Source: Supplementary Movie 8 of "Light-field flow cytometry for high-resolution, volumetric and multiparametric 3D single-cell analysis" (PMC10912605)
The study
The authors build an imaging flow cytometer that photographs fluorescent cells carried through a microfluidic channel, using a microlens array to record 3D information in one camera frame, and test it on beads and several cell types.

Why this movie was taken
It is the conventional wide-field (not light-field) view of human Jurkat T cells, untreated or given 1 µM staurosporine (STS), a kinase inhibitor widely used to induce apoptosis. Cells were stained, then fixed, before imaging in flow. Magenta is mitochondria (MitoTracker Deep Red, 680 nm); cyan is the nucleus (SYTO16, 516 nm). Five panels are stacked, top to bottom: no treatment, then STS for 30, 60, 120 and 300 min. Each panel is a separate sample, so different cells pass through. In the frames seen, a panel shows one colour at a time; the paper pairs adjacent camera frames for two-colour imaging. The printed clock runs from 0.000 to 0.205 s over 42 frames, about 5 ms apart. Scale bar 10 µm.

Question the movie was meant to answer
What do the mitochondrial and nuclear signals of flowing cells look like in wide-field imaging, and do they differ between treatment times?

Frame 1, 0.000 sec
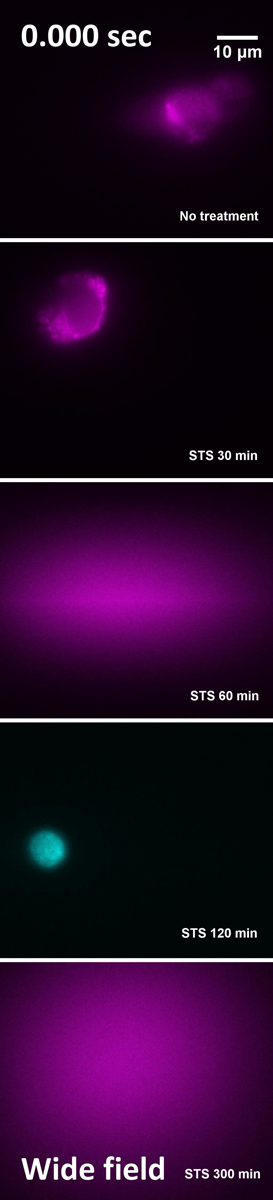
Jurkat cells are leukaemic T cells in which a large nucleus fills most of the volume, squeezing the mitochondria into a thin shell of cytoplasm. Living mitochondria pump protons outward, and the resulting membrane potential draws in MitoTracker Deep Red, which largely stays after fixation; SYTO16 binds nucleic acids and marks the nucleus. Staurosporine blocks many kinases and, in other work on Jurkat cells, triggers the intrinsic pathway: mitochondrial outer membranes become permeable, cytochrome c escapes, caspases activate, mitochondria fragment and chromatin condenses. Because these cells were fixed, each is a snapshot of its treatment time, and motion here is only flow.

The 30 min cell still holds well-stained mitochondria, packed into granular clusters on two sides and joined by a thin rim around a dimmer, smooth interior, probably the nucleus. That suggests potential was largely retained when it was stained. The untreated cell's mitochondria are also uneven, brightest along one edge, so clustering alone does not indicate drug action. The 120 min nucleus is round, roughly 9 µm across and unfragmented, with slight mottling. The 60 and 300 min panels show only structureless glow, probably defocused or background light stretched in contrast, so it cannot be read as mitochondria dispersing. One cell per sample cannot yet establish a treatment effect.

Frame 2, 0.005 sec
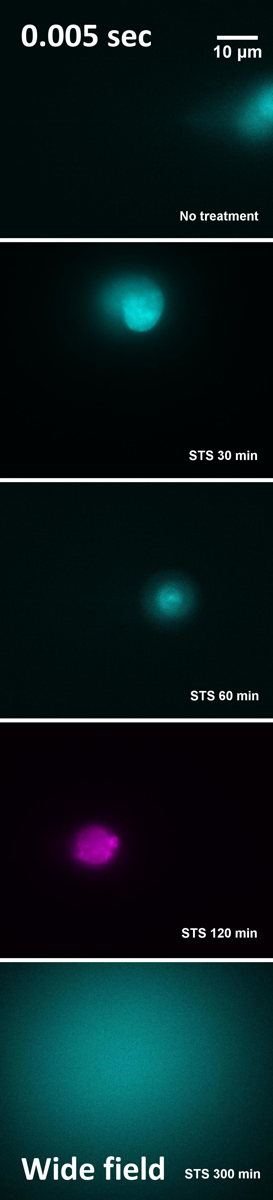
The fixed cells have been carried about 10–20 µm downstream, and the channel switch probably gives the other half of two cells. In the 30 min cell, SYTO16 reveals a rounded, mottled, unfragmented nucleus about 10 µm across, beside a blurred glow. This supports reading the dim interior as nucleus, with mitochondria packed around it.

If the 120 min cell is the same one, its mitochondria span only about 11 µm, hardly wider than its nucleus, and lack the earlier rim around a dark interior; small bright knobs sit at one edge. That fits cell shrinkage with mitochondria collapsed around the nucleus, or MitoTracker spreading after potential loss, but a small cell with mitochondria overlying its nucleus would look similar.

The 60 min nucleus has a compact core in a wide halo, which could be condensing chromatin or defocus. At similar flow speed it should already have been in view, so weak MitoTracker or unpaired frames are possible. The 300 min glow persists in SYTO16, supporting background.

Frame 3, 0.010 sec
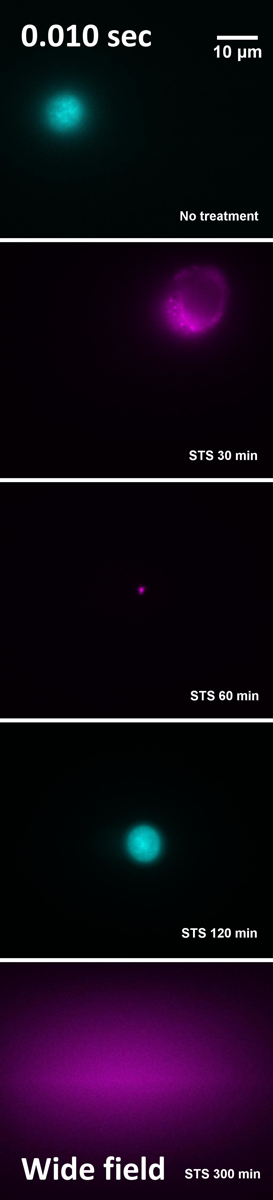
In the 30 min cell, the mitochondria crowd the cytoplasm on one side of a large nucleus, where MitoTracker resolves separate grains about 1 µm across; elsewhere only a thin shell of cytoplasm remains. The unlabelled oval, roughly 10 by 14 µm, matches the nucleus shown by SYTO16 a frame earlier, including its dim upper part, so this is probably the same cell moved about 14 µm. Dye confined to grains suggests potential persisted at staining. The grains could be early fragmentation or the short mitochondria of an ordinary T cell.

The untreated nucleus, a newly arrived cell, and the 120 min nucleus are both round, mottled and about 9–10 µm wide, so neither shows advanced condensation or fragmentation.

At 60 min, a lone 1–2 µm MitoTracker speck lies upstream of the previous nucleus. It is probably debris, dye aggregate or a cell fragment, not that cell's mitochondria. The 300 min sample still shows only background.

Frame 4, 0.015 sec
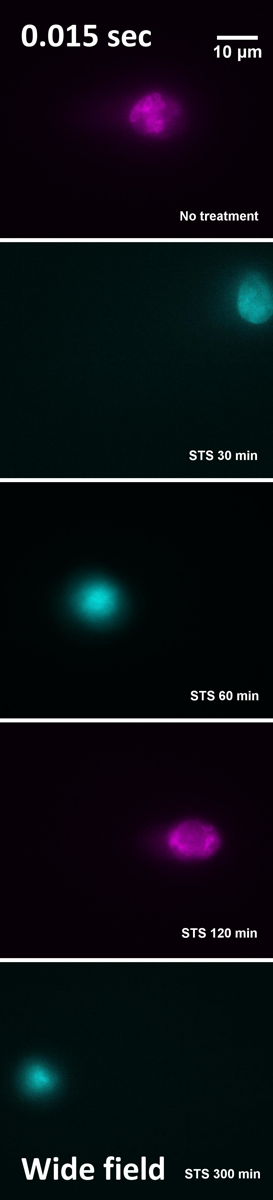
In the untreated cell, mitochondria form coarse clumps across a profile about 12 µm wide. If this is the cell whose nucleus appeared 5 ms ago, carried about 20 µm on, many must lie above or below that nucleus, so a filled-in MitoTracker pattern can occur without drug.

The 120 min cell is probably the same one seen since the first frame, because its nucleus and mitochondria have alternated through four views at a steady 12 µm per 5 ms. Its mitochondria now clump at both ends, joined by a rim around a dimmer interior; 10 ms earlier they looked more filled in, with knobs at one edge. A fixed cell cannot regather lost dye, so rotation or focus probably explains the difference, and the mitochondrial collapse or dye spread I suggested for this cell is unlikely. The confined dye suggests retained potential at staining. The 30 min nucleus, now leaving, remains mottled and unfragmented.

The 300 min sample delivers its first nucleus, a small blurred spot about 8 µm across. Because defocus usually enlarges an object, this hints at shrinkage or condensation, without proving it. With a cell in view, the background looks dark, confirming the earlier glow was stretched background. The 60 min nucleus is also too blurred to judge its chromatin.

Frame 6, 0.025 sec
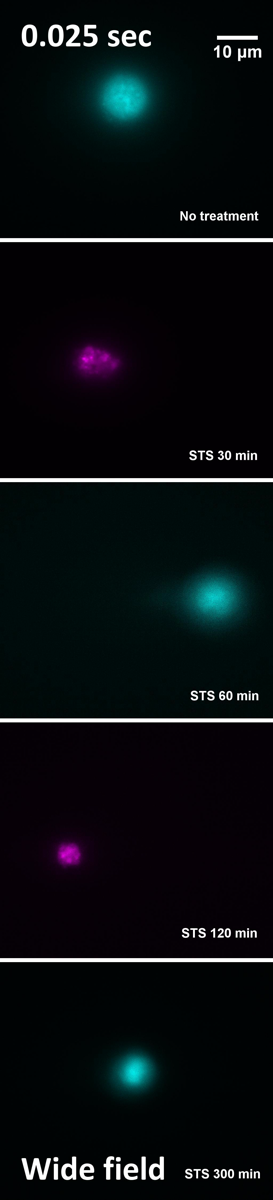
The 30 min sample now delivers the first clearly abnormal cell. Its SYTO16 signal is an irregular mass about 8 µm across, with one intense 2 µm globule and small specks at its edge, followed 17 µm downstream by coarse MitoTracker grains in a profile of roughly 10 by 7 µm. This is probably one shrunken cell with condensing, perhaps fragmenting chromatin, whose mitochondria still held dye at staining. Spontaneous death in culture could produce it too.

At 120 min, the rimmed cell's nucleus proves round and unfragmented. Behind it comes a MitoTracker body only 5–6 µm wide, probably an apoptotic body or severely shrunken cell, so the sample mixes states.

The 60 min cell carries a dense 4–5 µm mitochondrial knob on one side, either a cluster or a bleb. At 300 min, MitoTracker forms a smooth glow wider than the compact nucleus, which fits lost mitochondrial confinement. Both nuclei remain blurred, though, so defocus could explain it. The newly arrived untreated nucleus is large, round and mottled, about 11 µm across.

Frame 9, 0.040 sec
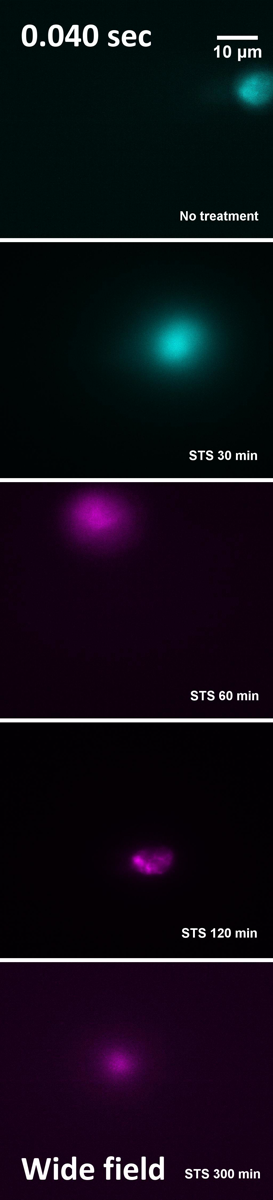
The 120 min sample now provides the clearest evidence of apoptosis so far. Between two views of the 5–6 µm MitoTracker body, spaced as flow predicts, SYTO16 showed several separate 1–3 µm globules. This fits one severely shrunken cell with a fragmented nucleus, more likely than the isolated apoptotic body I suggested. In other work, caspases activate DNA cutting and dismantle the nuclear lamina, producing such pieces. MitoTracker remains in clumps, so its mitochondria probably kept enough potential to load dye, or bound it independently of potential. The next 120 min cell is also small, about 10 by 7 µm, with clumped mitochondria.

The abnormal 30 min nucleus kept its bright globule downstream, supporting real chromatin condensation; the following cell is larger but blurred. Untreated mitochondria still ring a dark interior. The 300 min MitoTracker signal is weak and diffuse, fitting lost potential or defocus.

Several cells appear mid-channel without an upstream view, so passages were probably spliced, weakening my earlier inference about the unseen 60 min nucleus.

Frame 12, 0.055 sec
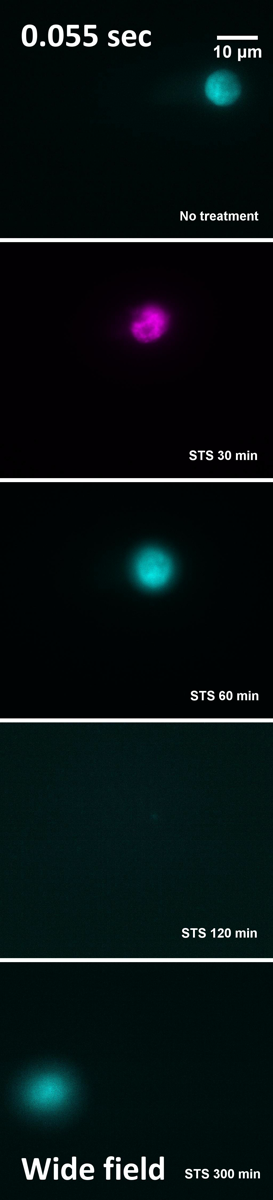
Apoptosis is far advanced in another 120 min cell: the small cell with clumped mitochondria proves to have a nucleus broken into three or four smooth, bright globules, the largest about 3–4 µm across, seen by SYTO16 about 17 µm downstream. MitoTracker still marks distinct clumps, so nuclear breakup need not coincide with loss of mitochondrial staining. The 30 min sample may contain a similar late cell, a MitoTracker body only 5 µm wide followed by an equally small, lobed SYTO16 signal. The two lie about 25 µm apart, well beyond the 12–18 µm steps of earlier 30 min cells, so they could be two small bodies or one cell across a cut. The next 30 min cell is about 9 µm wide, with mitochondria thick around a dim pocket, so responses differ between cells, or some were already dying.

The 60 min sample finally gives a sharp cell, and it looks close to untreated. Mitochondrial grains rim a whole, mottled nucleus about 10 µm wide, much as the untreated cell keeps its mitochondria around an intact nucleus. The haze across its interior could be out-of-focus mitochondria or slight dye spread.

A new 300 min nucleus is too blurred to stage.

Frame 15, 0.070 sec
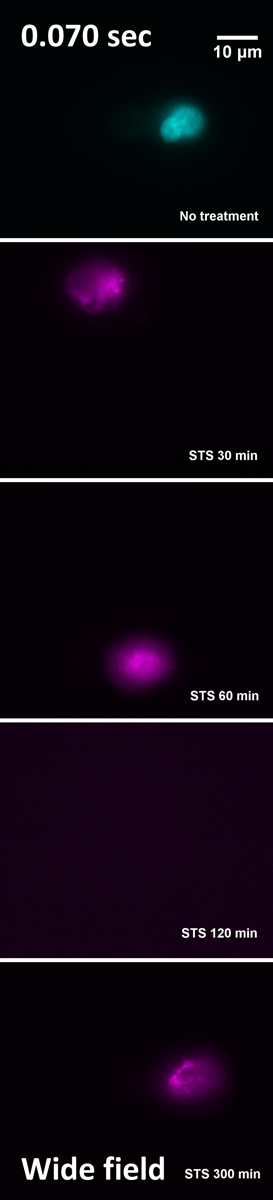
The clearest new result is that a cell can keep granular mitochondria through 300 min of staurosporine. In one 300 min cell, MitoTracker first marks clumps and a bead chain, then 10 ms later roughly 1 µm beads arched around a dark pocket, probably because the fixed cell rotated or drifted into focus. Potential at staining was therefore probably retained here, and the earlier smooth 300 min signals cannot be taken as typical dye loss. Its nucleus, seen between these views, is whole but too blurred to stage.

The 30 min cell with mitochondria around a dim pocket, which I had contrasted with a late cell, also has abnormal chromatin: SYTO16 shows a narrow cluster of intense fragments. The next 30 min cell is larger, about 14 µm, with mitochondria along its edge.

The untreated cell's two-lobed nucleus beside clumped mitochondria shows that lobing alone is not apoptosis. At 60 min, the first cell's interior now looks darker, favouring out-of-focus mitochondria over dye spread; the next is blurred, with a small nuclear knob. No 120 min cell passes.

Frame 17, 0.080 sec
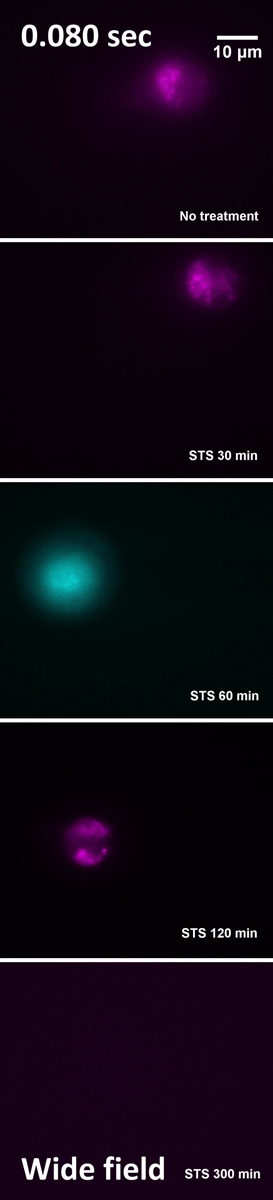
Nuclear and mitochondrial changes are uncoupled in the next 120 min cell: its SYTO16 signal is a compact, lobed mass only 5–6 µm wide, yet 5 ms and about 13 µm downstream, what is probably the same cell carries bright mitochondrial clumps in two caps across an 11 µm profile. Chromatin has probably condensed while mitochondria still held enough potential to load MitoTracker, before the cell shrank as far as the earlier fragmented ones.

The 300 min cell with beaded mitochondria points the other way. Its nucleus, which I called too blurred to stage, now comes into focus as round, mottled and about 9 µm wide, so this cell shows no clear nuclear apoptosis despite the longest exposure. The 30 min cell likewise has a whole nucleus between mitochondrial clusters.

At 60 min, the blurred cell's nucleus proves small and unevenly lobed, about 7–8 µm, suggesting early condensation, though untreated nuclei can be lobed too. The new untreated cell gathers mitochondria on one side, so polarisation needs no drug.

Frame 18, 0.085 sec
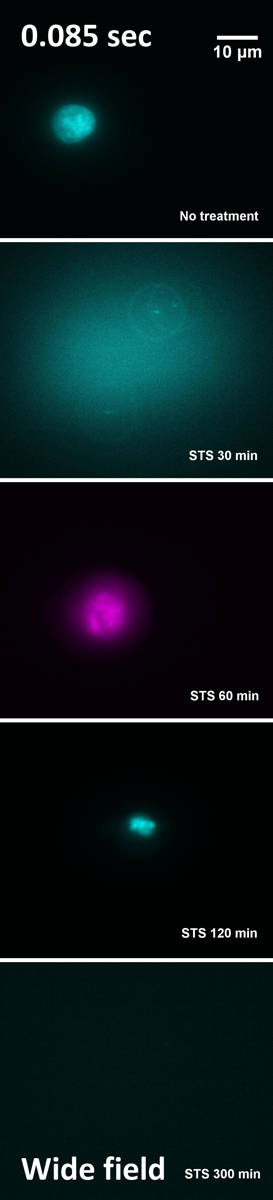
The lead 120 min cell still carries a collapsed nucleus. SYTO16 again shows an intense, lobed mass, about 6 by 4 µm, roughly 13 µm downstream of the two mitochondrial caps. These caps now lie between two views of similar compact chromatin, at flow-like spacing, which supports reading them as one cell with condensed chromatin and mitochondria that still hold MitoTracker. A sideways offset of about 4 µm, from drift or an eccentric nucleus, leaves some doubt. The lobes could mark budding or early fragmentation, but they are not clearly separate pieces.

A newly arrived untreated nucleus gives the contrast: round, mottled and about 10 µm wide, with chromatin spread through its volume.

At 60 min, MitoTracker fills a hazy core about 10 µm wide crossed by a narrow dark cleft. It lies about 9 µm sideways from the preceding nucleus, so pairing is uncertain, and blur prevents judging dye spread.

The 30 min cell is no longer in view. Within the stretched background glow, SYTO16 shows three faint specks, 1–2 µm across, one of them at the centre of a dim ring about 13 µm wide. A ring centred on a speck is probably the blur of a small particle far from focus; a dead cell almost empty of stainable DNA is possible, but nothing here shows DNA being released. The 300 min panel is empty.

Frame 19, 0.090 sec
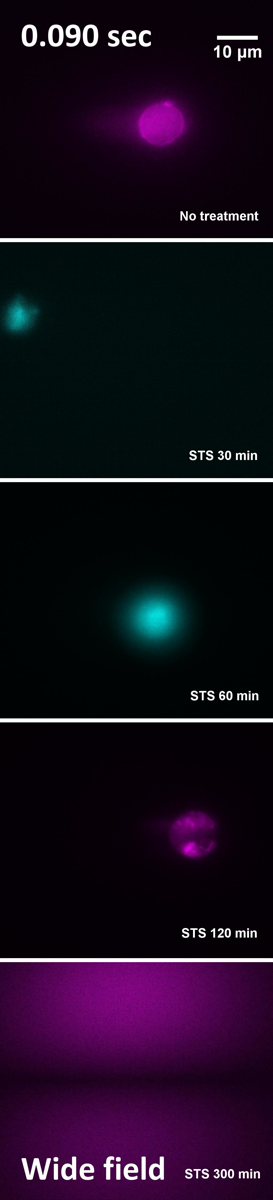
The untreated sample now supplies a useful control for dye spread. One cell's MitoTracker fills a nearly even disc about 12 µm wide, roughly 21 µm downstream of the intact nucleus seen 5 ms earlier, so the two are probably the same cell. Mitochondria above and below the nucleus, slight defocus or dye leaving them could all produce this fill. A smooth MitoTracker signal alone therefore cannot show staurosporine-induced potential loss.

The 120 min cell again has clumped mitochondria in two caps, about 12 µm downstream of its compact nucleus. The dark cleft between them now lies closer to that nucleus's flow line, which strengthens the pairing and probably marks where the condensed chromatin sits.

A new 30 min nucleus is irregular, about 8 µm across, with a bright core and a side knob, suggesting condensation or budding; lobing remains possible. The 60 min nucleus lines up with the preceding hazy mitochondria but is too blurred to stage. The 300 min sample shows only background.

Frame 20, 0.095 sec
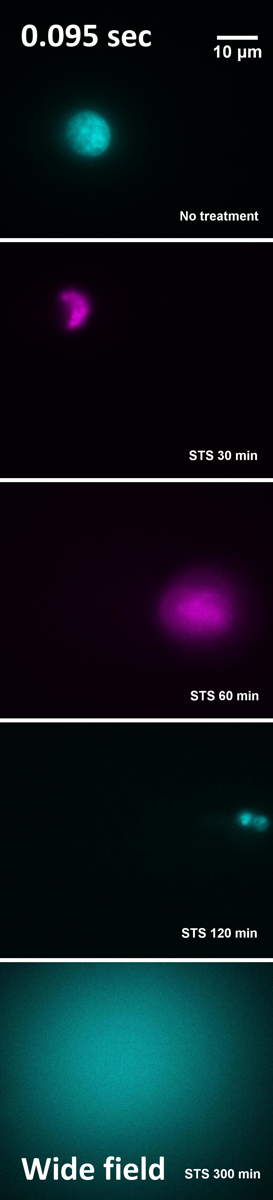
The lead 120 min cell has probably gone beyond chromatin condensation to nuclear fragmentation. SYTO16 now resolves two compact, bright globules, each about 3 µm across and touching or nearly so, roughly 14 µm downstream of the two mitochondrial caps. I had left budding and early fragmentation open, and this view favours fragmentation, although a narrow bridge could remain. The fixed cell did not break its nucleus within milliseconds; rotation or better focus probably exposed the gap. A sideways offset of about 3 µm persists, so the pairing with well-stained mitochondria is likely but not certain.

The 30 min cell gathers its mitochondria into a crescent about 10 µm long, open toward an unlabelled pocket. At flow-like spacing from the irregular nucleus, this probably shows mitochondria cupping it, with potential retained at staining; untreated cells also polarise mitochondria.

The new untreated nucleus is round, mottled and about 11 µm wide. The 60 min mitochondria remain too blurred to judge, and no 300 min cell is in view.

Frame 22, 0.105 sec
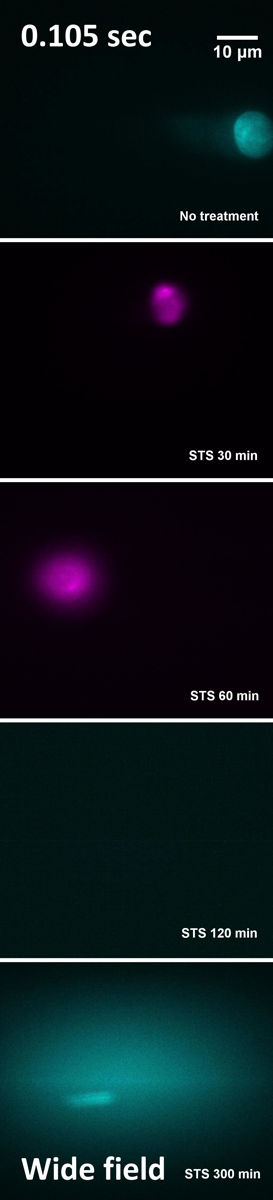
Nuclear change is now clearer in the 30 min cell whose mitochondria form a crescent. About 10 µm farther on, SYTO16 shows a main nuclear mass roughly 6–7 µm wide with smaller knobs, about 1–2.5 µm, crowded at one edge. This favours budding or early fragmentation over the simple lobing I left open. MitoTracker then marks a bright cap beside a smoother, dimmer fill about 10 µm long. The fixed cell has probably rotated, bringing mitochondria over the nucleus, though some dye spread is possible.

The untreated cell provides the contrast. Its mitochondria gather on one side while a thin rim outlines a dark pocket, and SYTO16 views before and after place a round, intact 11 µm nucleus there. Polarised mitochondria are therefore normal; the knobbed chromatin distinguishes the 30 min cell.

A new 60 min cell is too blurred to judge. The 300 min sample carries a faint streak, about 12 by 3 µm, seen successively in both dyes: probably debris or a small fragment smeared by motion, not an identifiable nucleus. No 120 min cell is visible.

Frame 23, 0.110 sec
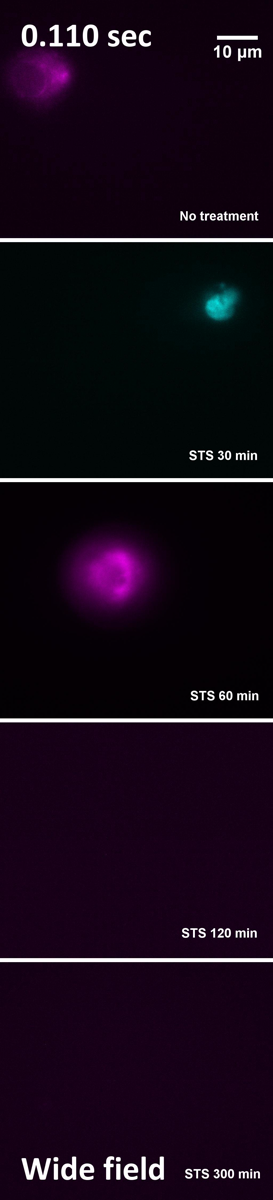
The 30 min cell's abnormal chromatin holds up in another view. SYTO16 shows a dense, uneven main mass about 7 µm across with a knob of roughly 3 µm on one side and a small speck beside it, about 13 µm downstream of the preceding MitoTracker cap. Flow-like spacing supports one cell with condensed, budding or fragmenting chromatin and mitochondria that still held dye at staining.

The 60 min cell's mitochondria now form a thick, uneven ring, about 10 µm wide, around a dim pocket that is probably nucleus, so dye spread through the whole cell looks less likely. MitoTracker appears twice running here, breaking the usual dye alternation, so a splice or a second cell is possible; the surrounding haze is probably defocus.

A new untreated cell likewise rims a dim interior with mitochondria and clumps them at its leading edge. The 300 min streak has no MitoTracker counterpart where flow should carry it, so its identity remains open. No 120 min cell is visible.

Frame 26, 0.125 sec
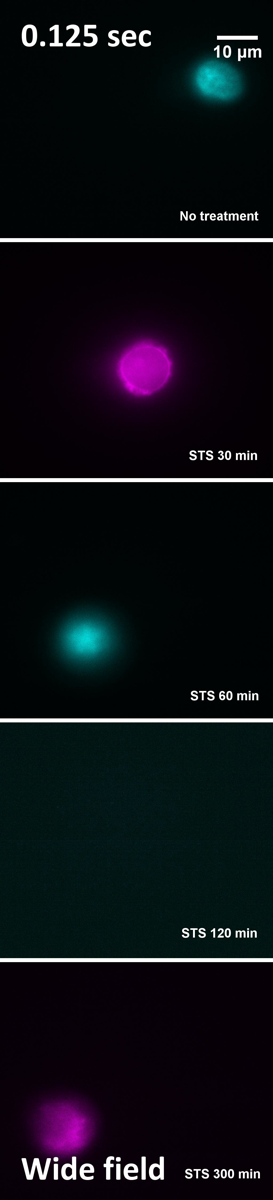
The 30 min sample now shows that an even MitoTracker fill need not mean dye spread. One cell's dye fills a smooth disc about 13 µm wide, edged by a thin, beaded rim, with the interior about as bright as the surrounding shell. Yet 10 ms earlier, at flow spacing, what is probably the same cell had an interior only about 0.7 times as bright as its rim. SYTO16 between the two views shows a large, mottled, unfragmented nucleus, about 12 by 11 µm. A fixed cell cannot redistribute dye in that time, so focus or rotation probably produces the even fill, bringing out a thin mitochondrial shell above and below the nucleus. Slight dye release from mitochondria that lost potential is not excluded, but the fill is no evidence for it. The untreated cell, with an intact nucleus, keeps a clumpier rim around a dimmer interior.

The ringed 60 min cell does have a nucleus at flow-like spacing, whole but blurred, with one bright chromatin spot, perhaps local condensation. The next 60 min nucleus is unreadable.

At 300 min, a small nucleus with a core near 5 µm suggests condensation. The MitoTracker body that follows lies about 10 µm sideways and no farther downstream, so it probably belongs to another cell. No 120 min cell passes.

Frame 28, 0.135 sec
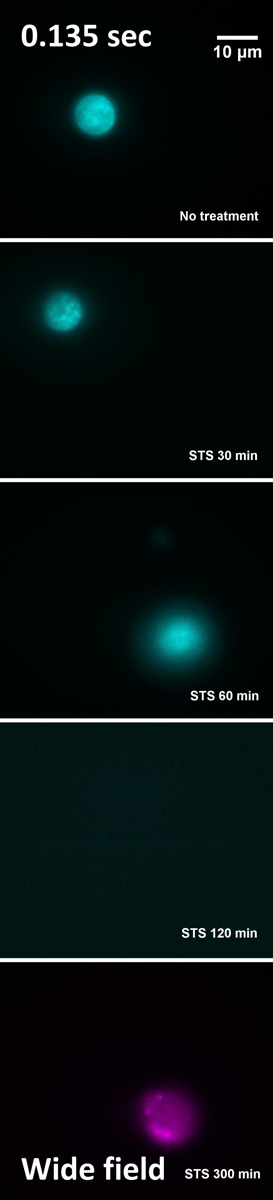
A 300 min cell probably combines an intact nucleus with partly diffuse MitoTracker. Two MitoTracker views bracket a round, mottled, 10 µm nucleus at flow-like spacing, so I was right to assign that MitoTracker body to a different cell from the small, compact nucleus. In the later, sharper view, bright beads line one edge while a dimmer, smoother signal fills the rest of a roughly 13 µm profile. Some mitochondria therefore probably kept potential at staining; the fill could be dye lost from others or out-of-focus mitochondria. Either way, five hours of drug has not visibly condensed this nucleus.

The 30 min cell with the smooth MitoTracker disc still has a whole, 11 µm nucleus, with one brighter chromatin patch but no fragments. The next 30 min nucleus resembles the untreated one, both round and mottled; the untreated cell's mitochondria form a crescent on one side, again showing polarisation without drug.

The 60 min cell's mitochondria and nucleus pair well but are too blurred to stage; the faint SYTO16 spot far to its side is probably debris or a defocused fragment. No 120 min cell passes.

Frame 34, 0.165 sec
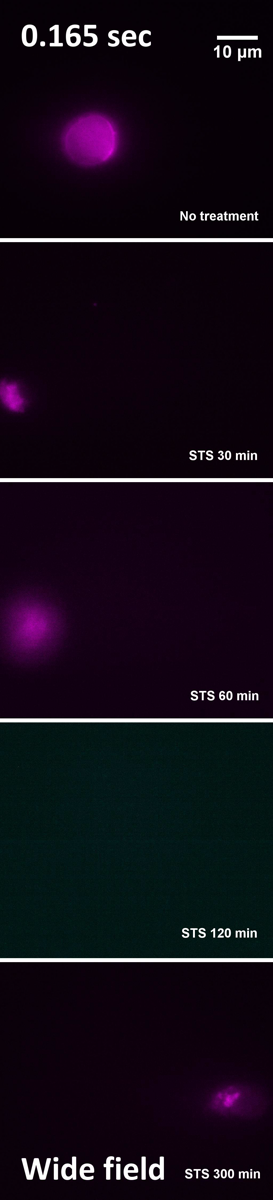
A 300 min cell now shows the most distinctive apoptotic chromatin so far. SYTO16 is concentrated in a thin, sharply bent band about 7–8 µm long, which reappears downstream with a dimmer area inside its curve. Chromatin has probably condensed against one side of the nucleus, a pattern known from apoptosis before nuclear breakup. Between and after these views, MitoTracker marks one bright clump in a dimmer profile up to 14 µm long, so some mitochondria still hold dye and others may have lost it.

At 60 min, a granular, clustered nucleus about 12 µm long travels with a more compact one amid irregular mitochondrial clumps, probably a dying cell stuck to another cell. Drug effects remain uneven at 120 min. A small body, about 8 µm wide with three bright MitoTracker clumps, has no SYTO16 5 ms later where flow should carry it, so it is either a fragment without a nucleus or was cut off by a splice. The next 120 min nucleus is oval and whole, with MitoTracker going from one-sided to smooth. An untreated cell made the same change, from a crescent at 0.130 s to a smooth disc at 0.140 s around an intact nucleus, so orientation or focus could explain it.

One 30 min nucleus is faint, but an apparent splice prevents checking its mitochondria.

